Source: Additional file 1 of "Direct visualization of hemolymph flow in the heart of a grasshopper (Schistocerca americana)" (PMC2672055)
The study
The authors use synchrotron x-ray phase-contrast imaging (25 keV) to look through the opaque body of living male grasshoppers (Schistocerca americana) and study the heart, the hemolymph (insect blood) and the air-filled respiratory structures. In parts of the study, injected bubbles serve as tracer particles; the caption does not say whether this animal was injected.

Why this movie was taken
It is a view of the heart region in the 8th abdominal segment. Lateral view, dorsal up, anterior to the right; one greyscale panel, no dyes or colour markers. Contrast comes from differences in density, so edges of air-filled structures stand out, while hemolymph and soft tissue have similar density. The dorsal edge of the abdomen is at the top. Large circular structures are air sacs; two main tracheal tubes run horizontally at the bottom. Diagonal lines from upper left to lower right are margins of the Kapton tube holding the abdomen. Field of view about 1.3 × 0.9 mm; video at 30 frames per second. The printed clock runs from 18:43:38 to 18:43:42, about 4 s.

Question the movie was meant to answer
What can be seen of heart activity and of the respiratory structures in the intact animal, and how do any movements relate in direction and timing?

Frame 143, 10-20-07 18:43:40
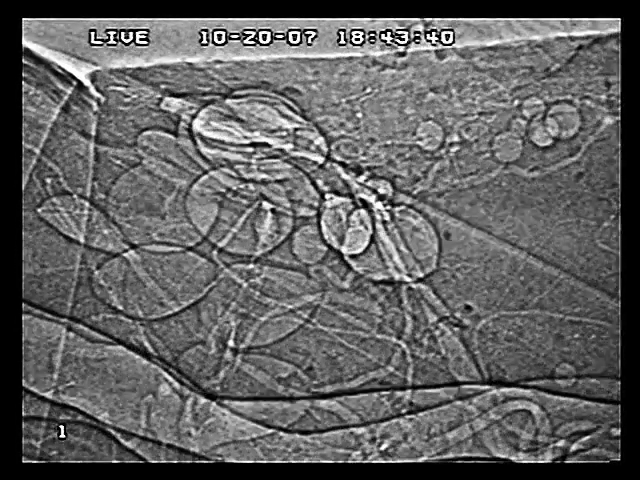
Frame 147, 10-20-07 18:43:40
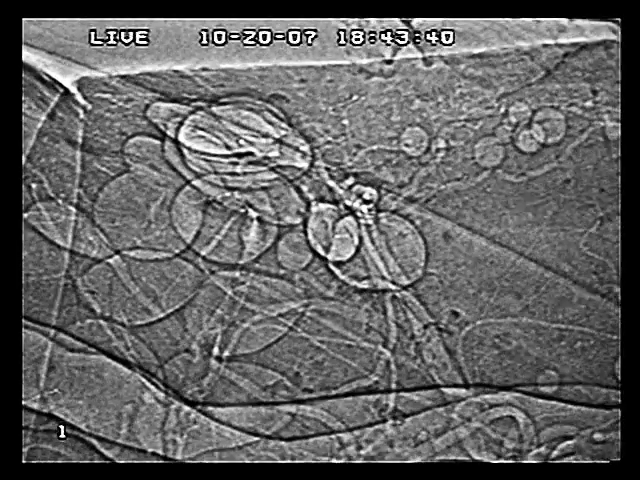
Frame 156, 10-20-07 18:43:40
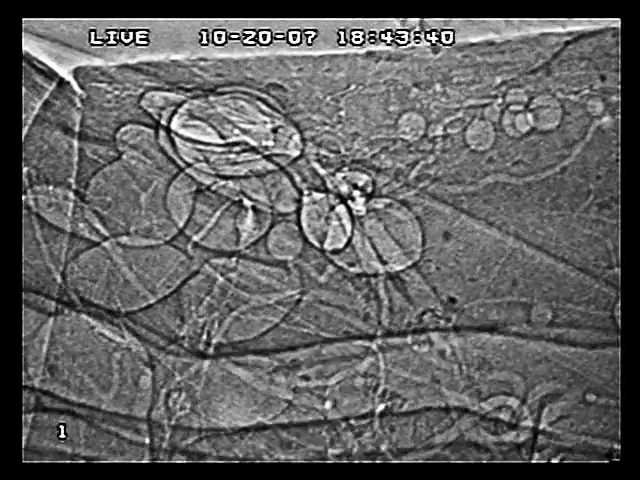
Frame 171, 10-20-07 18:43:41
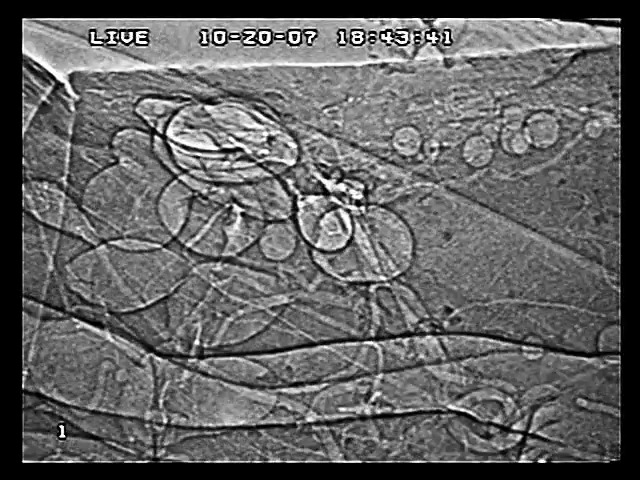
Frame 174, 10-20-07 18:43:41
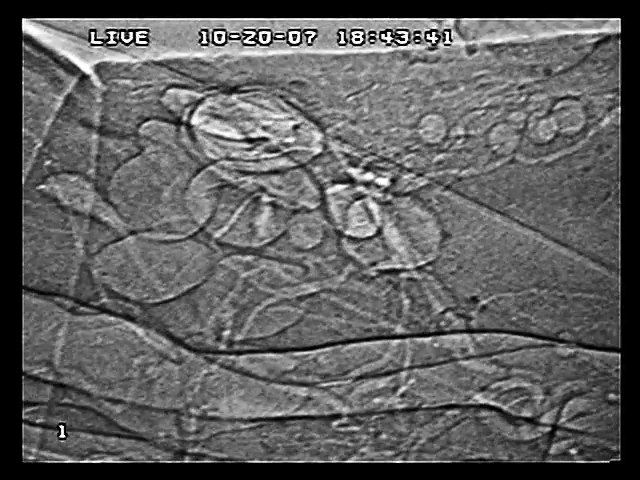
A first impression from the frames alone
A large dorsal surge of the viscera occurs without emptying the sacs. The trunk's upper margin rises by more than 80 µm and crosses fine tracheae that were clear of it, then sinks, while the bulb, posterior sacs and folded sac stay open. The dorsal tissues rise far less, and some of that is a shared shift with the tube. Both trunk margins appear to move up, so the trunk seems displaced rather than dilated. A gut contraction, ventral abdominal muscle activity, compression with spiracles closed, or a body roll could explain it. If sac volume really holds while the viscera rise, this is a third kind of movement beside heartbeat and ventilation.

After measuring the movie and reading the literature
Grasshopper innards jump upward while air sacs stay open
In one x-ray clip, the main air tubes deep in a grasshopper's tail end jump about 0.16 mm toward the back in under half a second, midway between two breaths, while nearby air sacs stay open; the jump is real but seen once, and it matches in size and speed the squeezing of the space around the heart that the authors already measure.

What cannot be tested comes first. This is one event in one animal, in a single side view, so sac volume, spiracle state, muscle activity and body roll cannot be settled.

What is seen: the posterior air sacs collapse twice, near frames 131 and 181. In the one complete interval between those collapses, the main tracheal trunk jumps toward the back by about 157 µm in 0.4 s. Dorsal tissues rise together by about 44 µm, leaving 118-130 µm of movement that is the trunk's own. The boundary is sharp: overlying tissue moves about 20 px and the trunk about 60-68 px, whereas in a ventilation stroke the dorsum moves and the trunk hardly does. Trunk width is steady from frame 153 to 172 and narrows in the next breath, so it is displaced rather than dilated over that stretch. The trunk starts about two frames ahead of the dorsum and the tube.

The sacs stay open, but not all are untouched. The bulb's right edge holds within 3 px, yet its lower edge is pushed up about 27 µm, and some fits suggest a few percent shrinkage afterwards. "Without emptying" is fair as a side view; "volume holds" is not shown. "Then sinks" is only partly true, because the trunk is still raised during the next breath.

A third kind of movement would be needed only if heartbeat and ventilation failed to explain the lift. Deep tissue rises while dorsal tissue stays flat or moves the other way in 3 of 5 other movies, about once a second; in S2 the large sacs clearly keep their outlines. The authors measure this kind of movement as pericardial-sinus compression. Their Fig. 5 shows one of about 125 µm in 0.4 s, nearly the same size and speed, and they say sac compression in this very file is independent of it.

Against that reading, the lift is larger than the deep-only bumps in S3 and S4, its spacing from a smaller earlier rise is 1.7 s rather than about 1 s, and there is no clean return. An abdominal stroke with closed spiracles remains possible; pumping without gas release is cited for a related locust. So does a postural shift, because the tube line stayed up afterwards; the rise of all trunk outlines speaks against a simple roll only if they are a left-right pair, which is inferred.

The finding is a sound measurement of an unreported event, most likely a large instance of a movement the paper already describes.

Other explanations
1. Abdominal stroke with spiracles shut (about 20%). For: the dorsum lifts about 20 px, much as in a breath; tissue shifts about 10 px forward (f153-163); sacs may shrink a few percent. A paper I opened cites pumping without CO2 emission in adult Schistocerca gregaria. Against: the trunk leads, and the depth pattern is the reverse of a normal breath. Spiracles not recorded.

2. Roll or postural shift in the tube (about 15%). For: overlapping layers slide past each other; the tube line rises 25 px and stays up after the dorsum returns; the trunk stays up too. Against: a roll about the midline should move left and right trunks oppositely, yet lines A, B and C all rise; dorsal blocks move as one. That A and B are a left-right pair is not established, and a slanted tube line also shifts if the tube slides along its axis. A second view is needed and does not exist.

3. Hindgut or rectal contraction (about 9%). For: established anatomy puts hindgut in this segment. Against: uniform lift with no travelling wave; gut wall not visible.

4. Tracking, splice or whole-image drift (under 1%): excluded by the depth step and absence of repeated frames.

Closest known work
NEAREST: PMC2672055 (opened; source). Same: compression of the pericardial sinus by dorsal movement of the diaphragm, similar amplitude and speed, out of step with tracheae and sacs. Left as new: one measured lift in segment 8, trunk ahead of dorsum, not returning to baseline.

PMC6465363 (passages opened). Same: pumping with spiracles closed and no tracheal compression in beetle larvae (63.7% of events), cites pumping without CO2 emission in adult Schistocerca gregaria, proposes that organs shift within the body cavity. Differs: its own data are beetle pressures and external movement.

PMC2944847 (passages opened). Same: ventral abdominal contraction drives fluid dorsally (and backward), apart from the heartbeat itself. Differs: mosquito, bursts, tracks fluid rather than organs.

PMC1831761 (passages opened). Same: x-ray views of gut translation in a carabid beetle. Differs: foregut.

PMC5007674 (abstract from search; opened with a word search that found no match). 3D air-sac shrinkage in a cricket; shows that shrinkage is anisotropic, so a side profile alone cannot fix volume.

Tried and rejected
Single-template matching lost its targets during collapse; chained matching replaced it. The dorsal-edge gradient tracker jumped between edges; rough check only. Affine sac fits past f173 are invalid, so sac edges were tracked instead. There, the bulb right-edge trace follows another line before about f134, and the folded-sac upper-edge trace fails after f163; neither stretch is used as a number, and the f132-136 right-edge position is read from the profile image. The S2 detector has two spurious spikes, ignored. The slow-motion replay repeats the same frames and is not independent. "Sacs hold their volume" is rejected as a stated result: not measurable here, and one lower edge moved.

